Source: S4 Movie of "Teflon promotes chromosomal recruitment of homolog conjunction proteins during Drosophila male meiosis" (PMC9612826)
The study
In Drosophila males, homologous chromosomes are held together in meiosis I without crossovers, using the proteins SNM, UNO and MNM (together "SUM") and, for autosomes, Teflon (TEF). The authors change the levels of these proteins and film or fix the cells.

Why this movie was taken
It shows live spermatocytes from a bam>SUM male, in which the bamP-GAL4-VP16 driver overexpresses SNM, UNO and MNM, but not TEF; a companion movie adds TEF. Green is UNO-mCherry (false colour). Magenta is histone His2Av, marking chromosomes (the caption names both a GFP and an mRFP tag; GFP is likely, as UNO carries the red tag). Normally, nuclei entering meiosis I have three major chromosome territories, and UNO is strongest on the paired sex chromosomes. Frames are maximum projections of confocal stacks (40 planes, 0.5 µm apart); single panel. The clock (h:min:sec) runs from 0:00:00 to 1:45:00, about 45 s per frame. Scale bar 7 µm.

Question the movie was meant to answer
How are chromosomes and UNO arranged before meiosis I, and how do they behave through the division, when SUM is overexpressed?

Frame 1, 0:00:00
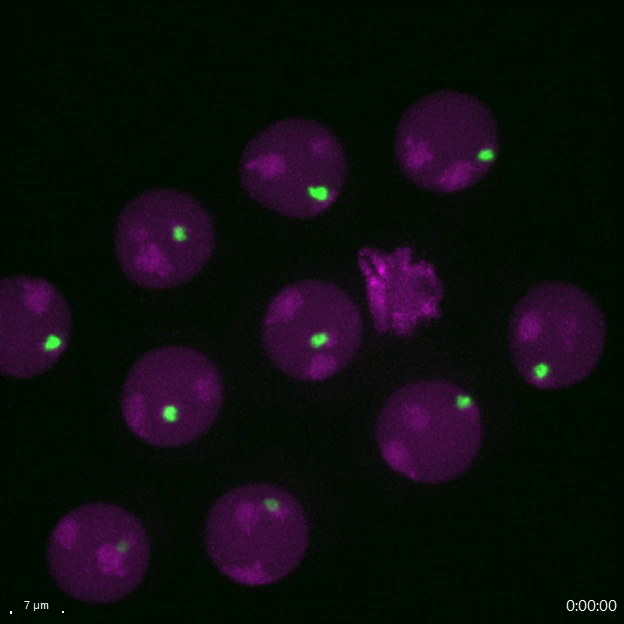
Drosophila males pair and segregate homologs in meiosis I without crossovers. Instead, SNM, UNO and MNM hold the homologs together, with TEF needed as well on autosomes. In a normal late spermatocyte, each large bivalent (X-Y, second and third) occupies its own territory against the nuclear envelope, and UNO concentrates on X-Y, where pairing depends on the rDNA. Other work shows that separase cleaves UNO at anaphase I, releasing the homologs (PMC7529252). This experiment asks whether excess SUM without extra TEF alters territory arrangement, where UNO sits, or how homologs separate.

All ten spermatocytes here are still in prophase I. His2Av fills round, sharply bounded nuclei about 13–14 µm across, so the envelopes are intact, and the chromatin is diffuse rather than condensed. Most nuclei show two larger His2Av patches plus one compact UNO focus with a little chromatin beside it, which fits two autosomal territories and a sex bivalent. Excess UNO stays overwhelmingly in that focus: only a trace, barely above background, lies over autosomal territories in most brighter-focus cells. Weak autosomal UNO also occurs in spermatocytes that segregate normally (PMC7529252), so the trace alone is not abnormal. Two neighbouring nuclei have a dimmer focus, perhaps reflecting different expression or stage. The ragged chromatin mass without UNO is probably a somatic nucleus, since the bam driver acts in germ cells.

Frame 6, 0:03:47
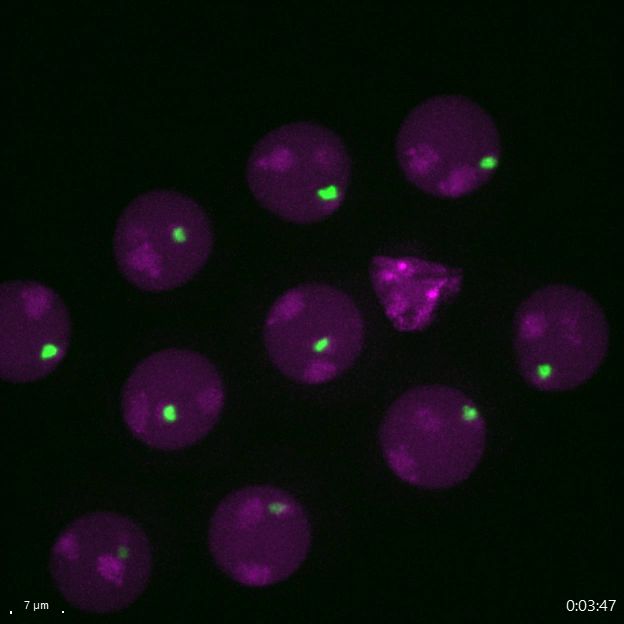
Nine of the ten spermatocytes stay in late prophase I, with no visible step toward division over nearly four minutes, but the one with the dimmest UNO focus is starting to change. Its nucleoplasmic His2Av has fallen by about a quarter by 0:03:47, while its neighbours have lost only a few percent, so its envelope is probably beginning to leak, although its outline is still round. In the other nuclei His2Av fills a smooth, sharp disc, so those envelopes are holding, and the autosomal territories remain diffuse and separate. Each nucleus keeps its single compact UNO focus in nearly the same place relative to its territories, turning or shifting only slightly. That suggests UNO is part of a stable assembly on the presumed sex bivalent, although steady brightness cannot show whether individual molecules exchange. The two dim foci stay dim, so that difference between cells is not momentary.

The UNO-negative nucleus behaves quite differently: it folds, rounds up and becomes wedge-shaped within a few frames, while dense His2Av spots, probably heterochromatin, come into view. This fits a soft somatic nucleus, perhaps of a cyst cell, being deformed by its own cytoskeleton or surroundings. It shows no ordered chromosome condensation or separation, so this is not a division.

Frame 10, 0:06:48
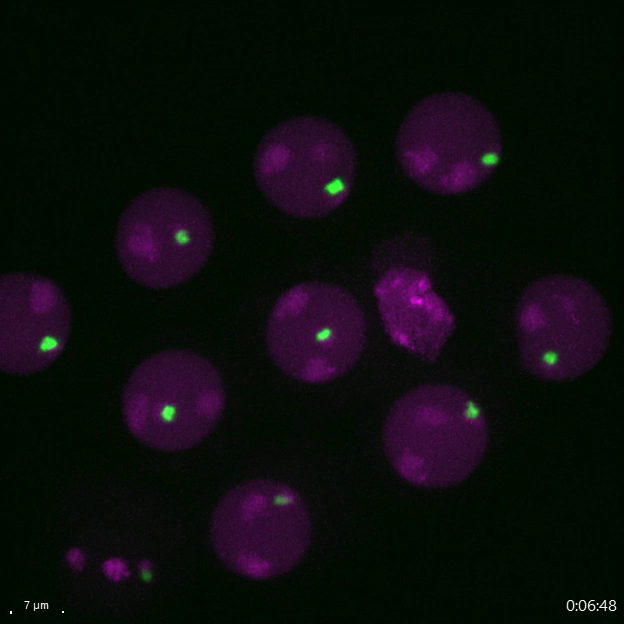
The first spermatocyte enters meiosis I: its nuclear envelope loses its barrier and its chromosomes condense. This is the cell with the dimmest UNO focus. Its nucleoplasmic His2Av, already falling at 0:03:47, is halved by 0:04:32 and almost gone by 0:06:03, as expected if unincorporated histone escapes into the much larger cytoplasm. Meanwhile the diffuse territories shrink into three separate compact masses, probably through Cdk1-driven, condensin-dependent compaction.

UNO stays with the smallest visible mass, at one side of it, which supports a sex bivalent with UNO concentrated at a limited site such as the rDNA. Excess SUM has not visibly fused this cell's bivalents or put detectable UNO on the two presumed autosomal ones, though pairing within each mass cannot be resolved.

That a dim-focus cell goes first favours stage as the reason for dimness, perhaps because UNO declines before entry. The other dim nucleus remains intact, as do the brighter ones. The presumed somatic nucleus keeps deforming without dividing.

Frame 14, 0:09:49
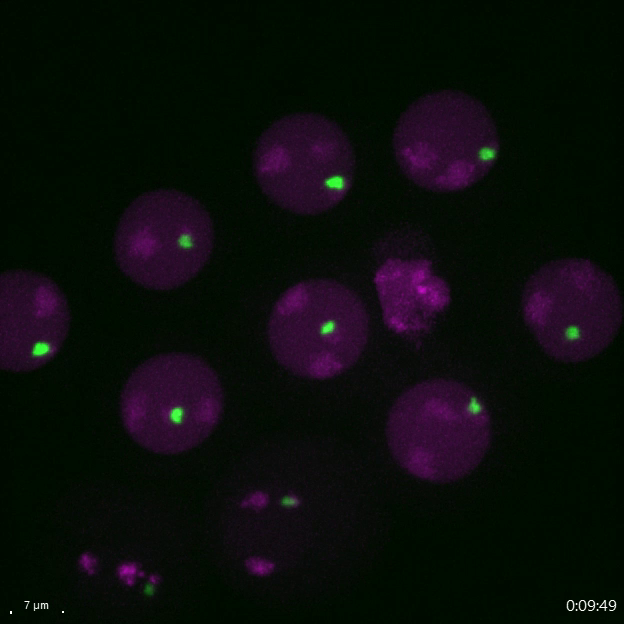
The second dim-focus spermatocyte now follows its neighbour into meiosis I, about three to four minutes later. Its nucleoplasmic His2Av weakens by 0:08:19 and is nearly gone by 0:09:04, leaving a faint haze across the much wider cytoplasm, as expected when free histone escapes through a leaky envelope. Over the same minutes its territories contract into two well-separated autosomal masses and a smaller one carrying UNO. Each territory therefore seems to condense in place into its own bivalent, and excess SUM has not visibly linked them.

UNO persists on the presumed sex bivalent in both cells, so envelope breakdown does not strip it off, consistent with removal later by separase.

Both dim-focus cells entered first, which strengthens the link between dimness and late stage. Their order could reflect a Cdk1-activating signal spreading through cytoplasmic bridges, but two cells cannot establish that. The other eight remain in prophase, and the first cell's bivalents shift a little without separating.

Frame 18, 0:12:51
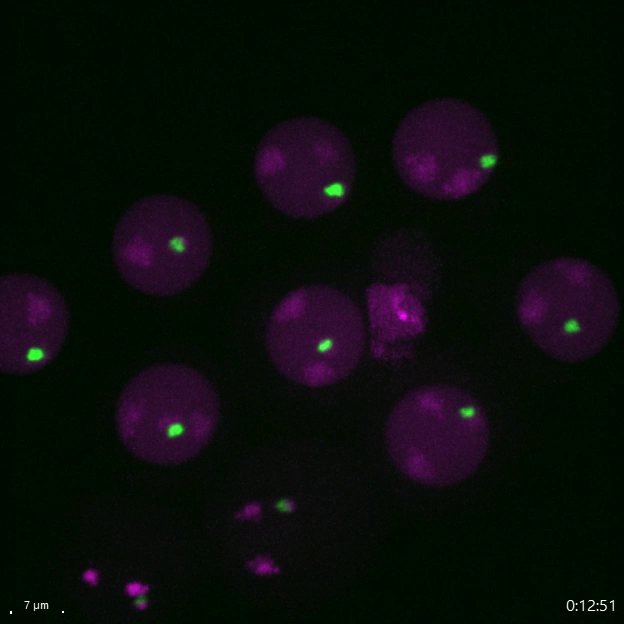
The first spermatocyte to enter meiosis I now condenses further and rearranges its bivalents. Its two presumed autosomal masses become smaller and brighter in His2Av. The UNO-bearing mass swings in by about 2 µm until it almost touches one of them, while the other autosomal bivalent stays apart. This fits prometaphase, with spindle microtubules probably catching kinetochores and pulling bivalents about, though the spindle is unlabelled. The contact may be chance overlap in projection, so it is not yet evidence of a linkage made by excess SUM.

In the second cell, the bivalents stay well separated, but the autosomal ones turn from compact to drawn-out, with pointed ends. Pulling on centromeres could do this, as could uneven condensation. No homologs part in either cell, and UNO remains on the sex bivalent, as expected before separase activation.

The other eight spermatocytes hold their envelopes, territories and UNO foci, so entry has not visibly spread beyond the first pair.

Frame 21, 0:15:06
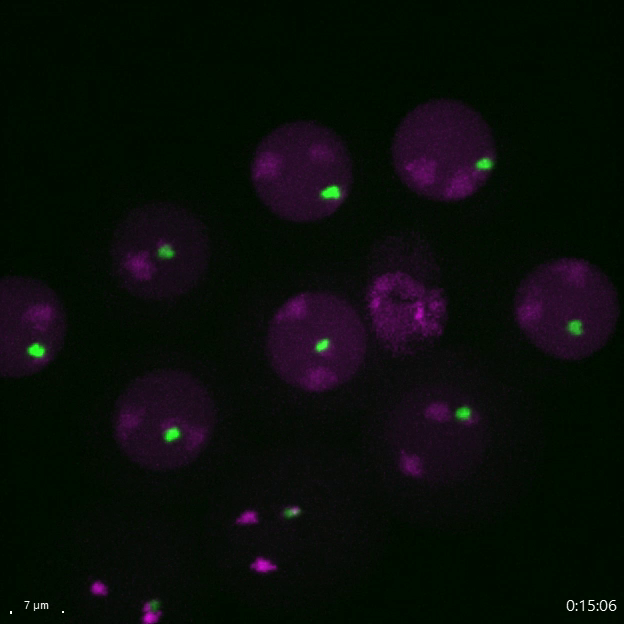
Entry into meiosis I now spreads beyond the first pair. The spermatocyte beside the second cell loses nucleoplasmic His2Av from about 0:14, and by 0:15:06 a faint haze extends past its former nuclear edge, consistent with histone escaping through a leaky envelope. Its autosomal territories shrink into two masses, with UNO on a separate small one. The upper-left nucleus, farther away, has lost about half its nucleoplasmic His2Av by 0:15:06, the lower-left one about a third, and the nucleus at the cropped edge is starting to dim. Because these nuclei kept brighter UNO foci than the first pair, a dim focus is not required for entry. Near-synchrony is expected in a cyst whose cells share cytoplasm, although the bridges are not visible here.

In the first cell, the autosomal mass travels about 4 µm past the UNO focus, which itself moves only about 2 µm, so UNO ends on the mass's other side. Rotation of a linked pair or independent passage in depth could explain this. The second cell's autosomal bivalents become more compact, without homologs visibly parting. Both cells retain UNO.

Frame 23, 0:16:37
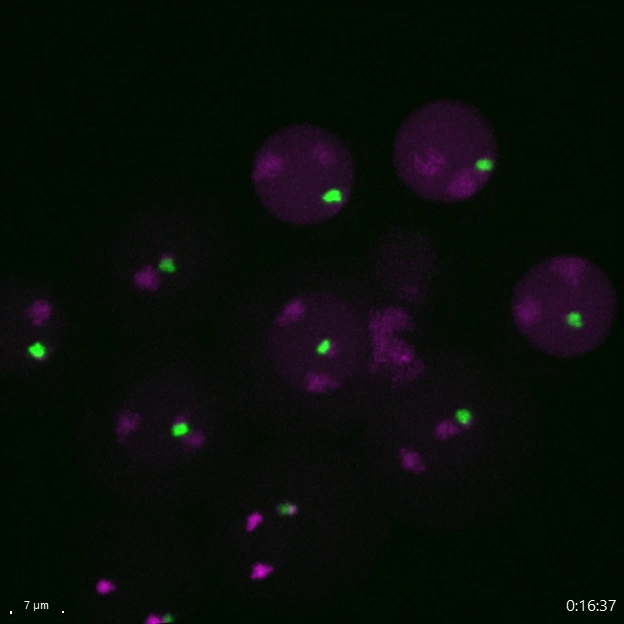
Entry into meiosis I now sweeps through most of the group. Four more spermatocytes, some of them already dimming at 0:15:06, lose most or part of their nucleoplasmic His2Av over the next 90 seconds. The two left-hand nuclei and the one at the cropped edge fade almost to background, while the central nucleus starts later and is only partly faded by 0:16:37, with a faint haze beyond its rim. Seven of ten cells have now entered. The three still sharply bounded lie together on the side away from the first pair, so the order looks like a wave. A Cdk1-activating signal spreading through shared cytoplasm could produce it, but so could a pre-existing gradient of maturity.

The entering nuclei condense their territories, and UNO stays a single compact focus in each. Two of them carry very bright foci, so the idea that UNO declines before entry now looks unlikely; the first pair's dimness probably has another cause, such as expression level.

In the first cell, the UNO-bearing mass and its autosomal neighbour shift again but remain in contact, favouring association over chance overlap without proving it. No homologs part.

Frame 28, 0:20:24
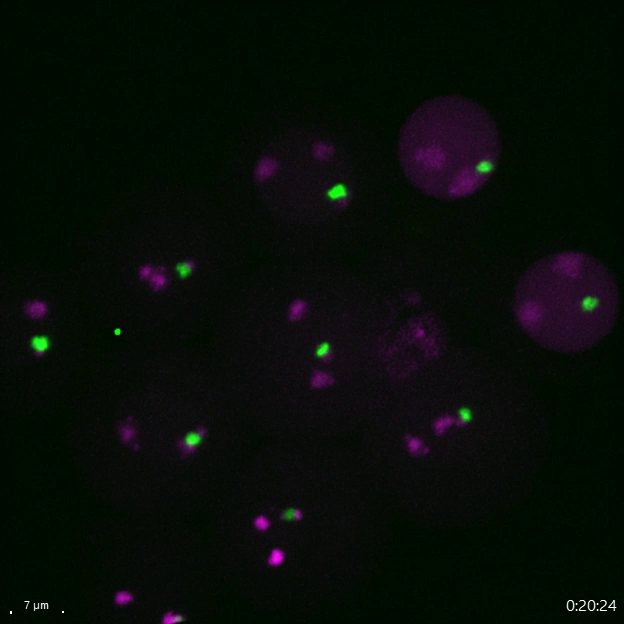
Meiotic entry reaches an eighth spermatocyte while the earliest cells move deeper into prometaphase. The central nucleus finishes losing free His2Av by about 0:18:08. The nucleus beyond it then dims from 0:18:53 and is nearly empty by 0:20:24, its territories contracting into two autosomal masses plus the UNO-bearing one. The two cells farthest from the first pair stay intact, so the wave-like order holds.

In the second cell, the autosomal bivalents lose their drawn-out shape and become compact and round, and the gap between them shrinks from roughly 6.5 to 5 µm. The first and third cells also gather their bivalents somewhat, probably as unlabelled spindle microtubules begin to bring them together, although no metaphase group has formed.

In the lower-left cell, the UNO focus moves onto its autosomal neighbour and stays overlapping. Elsewhere, sex and autosomal masses remain apart, so contact is not universal, and projection could still produce it. UNO persists in every cell and no homologs visibly separate.

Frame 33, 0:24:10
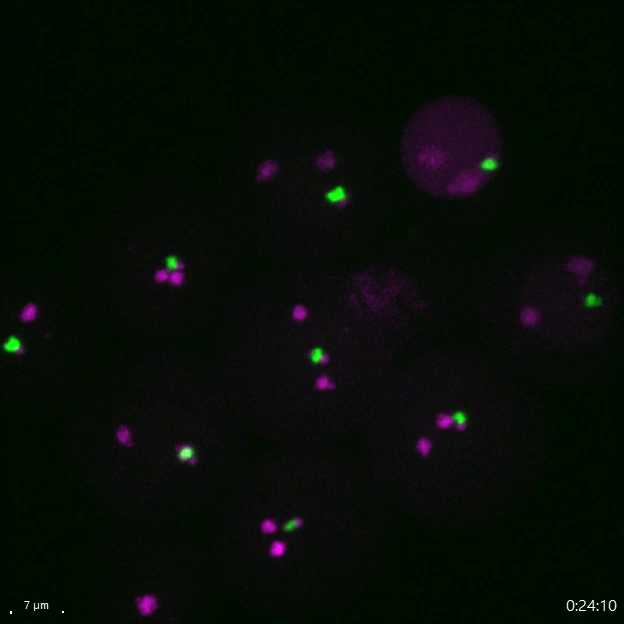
Chromosome gathering now overtakes entry as the main event. In the upper-left cell, which broke down its envelope after the first pair, the two touching autosomal bivalents are joined by the UNO-bearing mass, giving a tight cluster of three distinct masses by 0:24:10. This fits unlabelled spindle microtubules moving bivalents toward a common plate. In the second cell, the gap between autosomal bivalents shrinks from about 5 to 3 µm, and in the first cell two masses move together into one His2Av clump. That cell's UNO is lost at the cropped edge, so its removal cannot be inferred.

Clustering here probably reflects congression, which weakens contact between bivalents as evidence for a linkage made by excess SUM. In the lower-left cell, UNO and its autosomal neighbour change relative position yet stay overlapping, leaving linkage possible there.

The ninth spermatocyte enters: free His2Av fades from 0:22:40 and is mostly gone by 0:24:10. Only the tenth remains intact. UNO persists wherever it can be seen, and no homologs visibly part.

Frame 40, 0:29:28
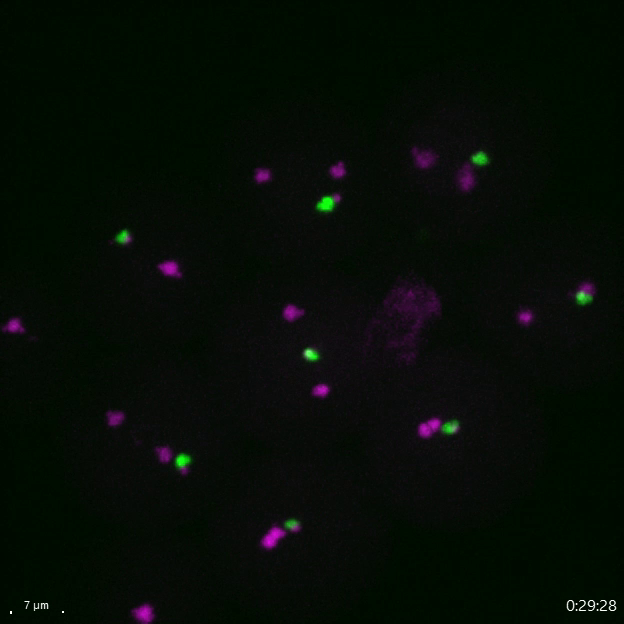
The tenth spermatocyte now enters meiosis I, losing its free His2Av between 0:24:56 and 0:27:12, so the whole group is in division. In the second and third cells the two autosomal bivalents come into contact, with the UNO-bearing sex bivalent close beside them. This fits congression toward a metaphase plate on the unlabelled spindle.

In the upper-left cell the autosomal bivalents also merge into one clump, but the sex bivalent leaves them from 0:24:56 and ends about 7 µm away, its UNO intact. The tight cluster there was therefore temporary, not settled congression as I suggested. The sex bivalent is perhaps being pulled toward one pole while its attachments are corrected.

In the lower-left cell, the autosomal mass emerges from behind UNO and now lies beside it. Both cells argue against a firm sex–autosome linkage made by excess SUM. The central cell's bivalents remain spread in a row, UNO persists wherever it is in view, and no homologs visibly part.

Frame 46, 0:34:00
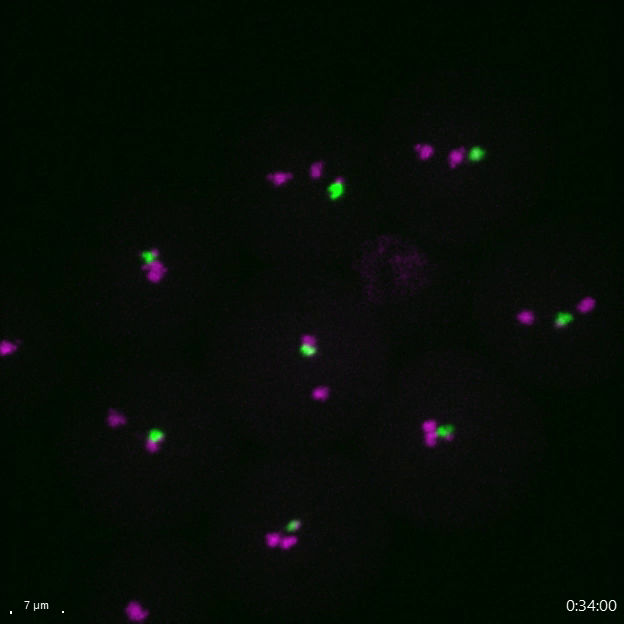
Bivalents in the later-entering cells now make abrupt, independent moves, as expected when prometaphase kinetochores gain, lose or correct microtubule attachments, though the spindle is unlabelled. In the upper-left cell, the sex bivalent returns over about three minutes from roughly 7 µm away and settles against the autosomal clump, so its earlier excursion was reversible and its UNO survived it. In the central cell, one autosomal bivalent barely moves until 0:32:29, then travels about 3 µm to meet the sex bivalent within 90 seconds.

In one late-entering cell, the UNO-bearing bivalent overlaps an autosome until 0:33:14, then slips to a place between the two autosomes by 0:34:00, so that overlap was not a firm linkage. In the lower-left cell, however, UNO swings around its autosomal neighbour without leaving it, so association there remains possible.

Now that chromatin is compact, faint UNO stands out on autosomal bivalents lying well away from the bright focus, clearest in the cells with bright foci and weakest in the second and upper-left cells. It is far below the sex-bivalent signal, but SUM is evidently on autosomes too, where it could hold homologs together. The tenth cell's autosomes finish condensing into compact masses, and the second and third cells hold tight three-bivalent clusters, approaching or at metaphase I. No homologs part.

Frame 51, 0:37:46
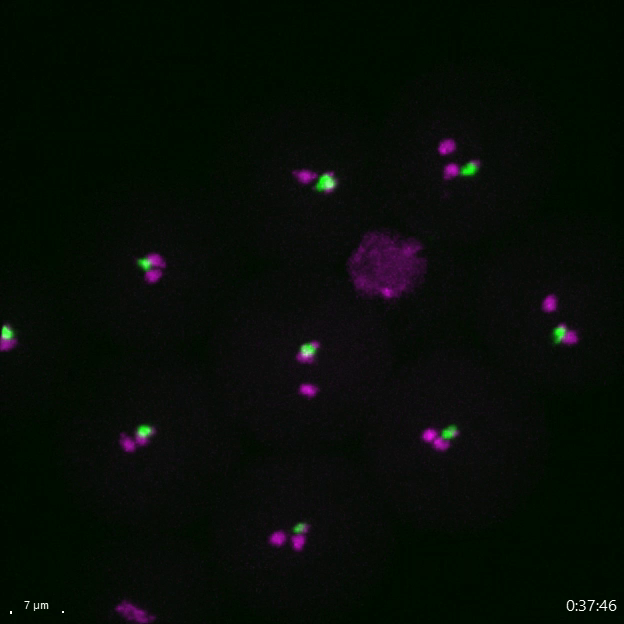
The later-entering spermatocytes keep congressing, in fits and starts. In the lower-left cell, the outlying autosomal bivalent comes in from nearly 6 µm to complete a three-bivalent cluster. In the top-middle cell, the two autosomes meet first, by 0:35:30, and the sex bivalent then closes on them. In the rightmost cell, one autosome swings about 5 µm within 45 seconds and stays beside UNO. Such jumps fit kinetochores being captured and transported by unlabelled microtubules rather than diffusion. In the central cell, one autosome still lies about 5 µm away.

The second and third cells hold loose clusters, with the second's autosomes slightly farther apart, so metaphase is not rigid. In the first cell, the cropped His2Av clump stretches to about 5 µm. That could be bivalents spreading across a plate or homologs beginning to part, but no two groups are resolved.

UNO persists on the visible sex bivalents, and comes back into view in the left-edge cell, so release by separase is not yet evident. The presumed somatic nucleus protrudes and rounds up without dividing.

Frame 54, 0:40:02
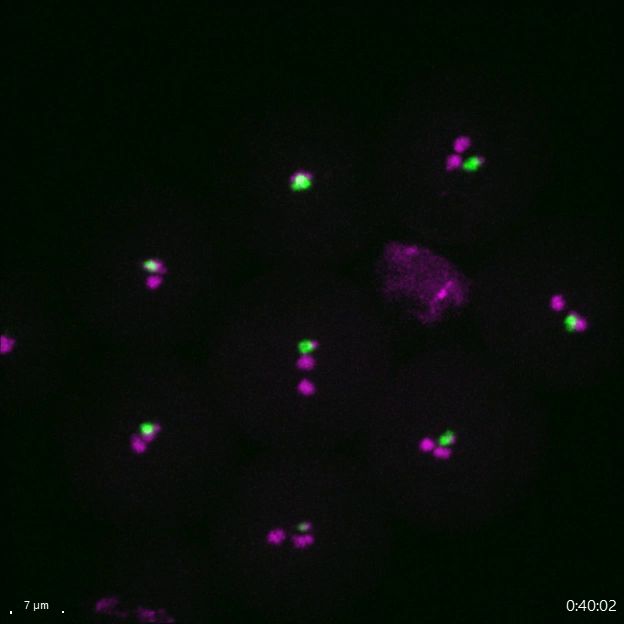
The first spermatocyte to enter meiosis I now very probably starts anaphase I, about 34 minutes after its envelope lost its barrier. Its stretched His2Av clump draws out at 0:39:17 and by 0:40:02 forms two main groups roughly 6 µm apart with faint chromatin between. This suggests that the stretch at 0:37:46 was its prelude. Separase could be releasing the homologs, with the trailing chromatin perhaps late to part, but the cell is cropped and its UNO is out of view, so neither UNO loss nor a true bridge can be established.

The second cell may be close behind. Its autosomal bivalents become two-lobed along a shared direction, as if the homologs were under opposed pull, and its UNO focus looks smaller and fainter, although it persists.

The later cells are still congressing. The outlying autosomes in the central and rightmost cells close to about 3.5 µm from their nearest autosomal neighbour, and the top-middle cell's bivalents collapse into one clump. UNO remains bright in these cells.

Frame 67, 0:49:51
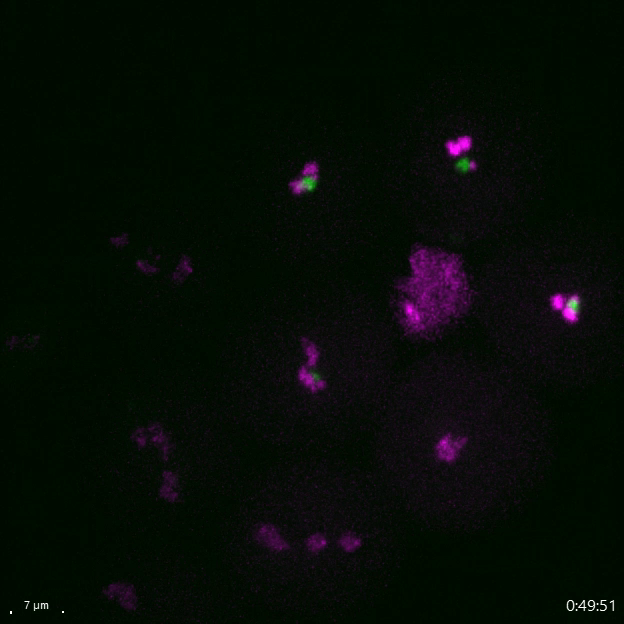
Separase very probably becomes active across the older half of the group, releasing homologs as UNO disappears. The second cell's UNO, already halved at 0:40:02, is gone by 0:41:33, and its two-lobed autosomes then spread into three masses, the outer two about 11 µm apart. The lower-left cell's UNO falls by half at 0:46:05 and is gone by 0:47:35, and the upper-left cell's follows about a minute later, each as the chromatin pulls apart. The third cell's UNO fades over the same minutes and is gone by 0:49:06, while its chromatin is still one clump in projection. In each of these cells UNO reaches half 31–33 minutes after the envelope leaked, so excess SUM has not made the trigger erratic.

Anaphase is not tidy. The second and upper-left cells each keep a mass between the outer groups, perhaps lagging chromosomes or homologs still joined by excess SUM, although projection cannot identify them.

The central cell congresses fully by 0:45:19, then stretches as its UNO dims, probably entering anaphase. The top-right, top-middle and rightmost cells, all late to enter, retain UNO without clear separation. Their UNO dims after 0:46:50, but His2Av brightens on that side of the group and fades on the other at the same time, so this dip is probably optical rather than cleavage.

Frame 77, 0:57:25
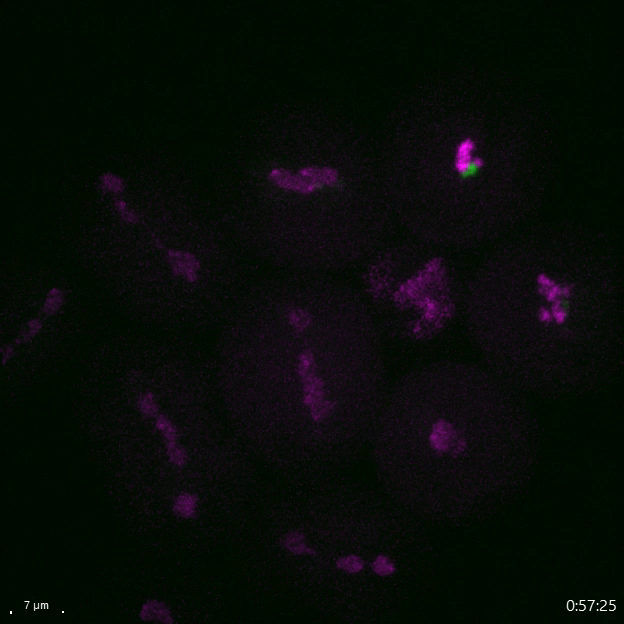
Anaphase I now spreads to the later cells, and its irregularity persists in the older ones. In the top-middle cell, the chromatin opens into two lobes by 0:51:22 with UNO beside them; UNO falls to a trace by 0:55:09, and His2Av forms a bar about 9 µm long by 0:57:25. The rightmost cell's compact cluster opens abruptly into several lobes between 0:55:54 and 0:56:39 as its UNO dims to a trace, fitting separase acting cell by cell. Only the top-right cell keeps a clear UNO focus, with its autosomes together. Its UNO recovers by about 0:54 from the earlier dip, while its neighbours lose theirs, so real cleavage is still to come there.

The older cells do not resolve into two clean groups. In the upper-left and lower-left cells the outermost masses move about 14–15 µm apart, but chromatin remains between them, including a thin thread in the upper-left cell that looks like a bridge. The second cell's three masses barely spread. Homologs may still be joined by excess SUM below detection or by unlabelled SNM and MNM, although entangled DNA could also hold them.

The third cell remains one clump more than eight minutes after losing its UNO, so its spindle may be seen end-on, with any separation hidden along depth.

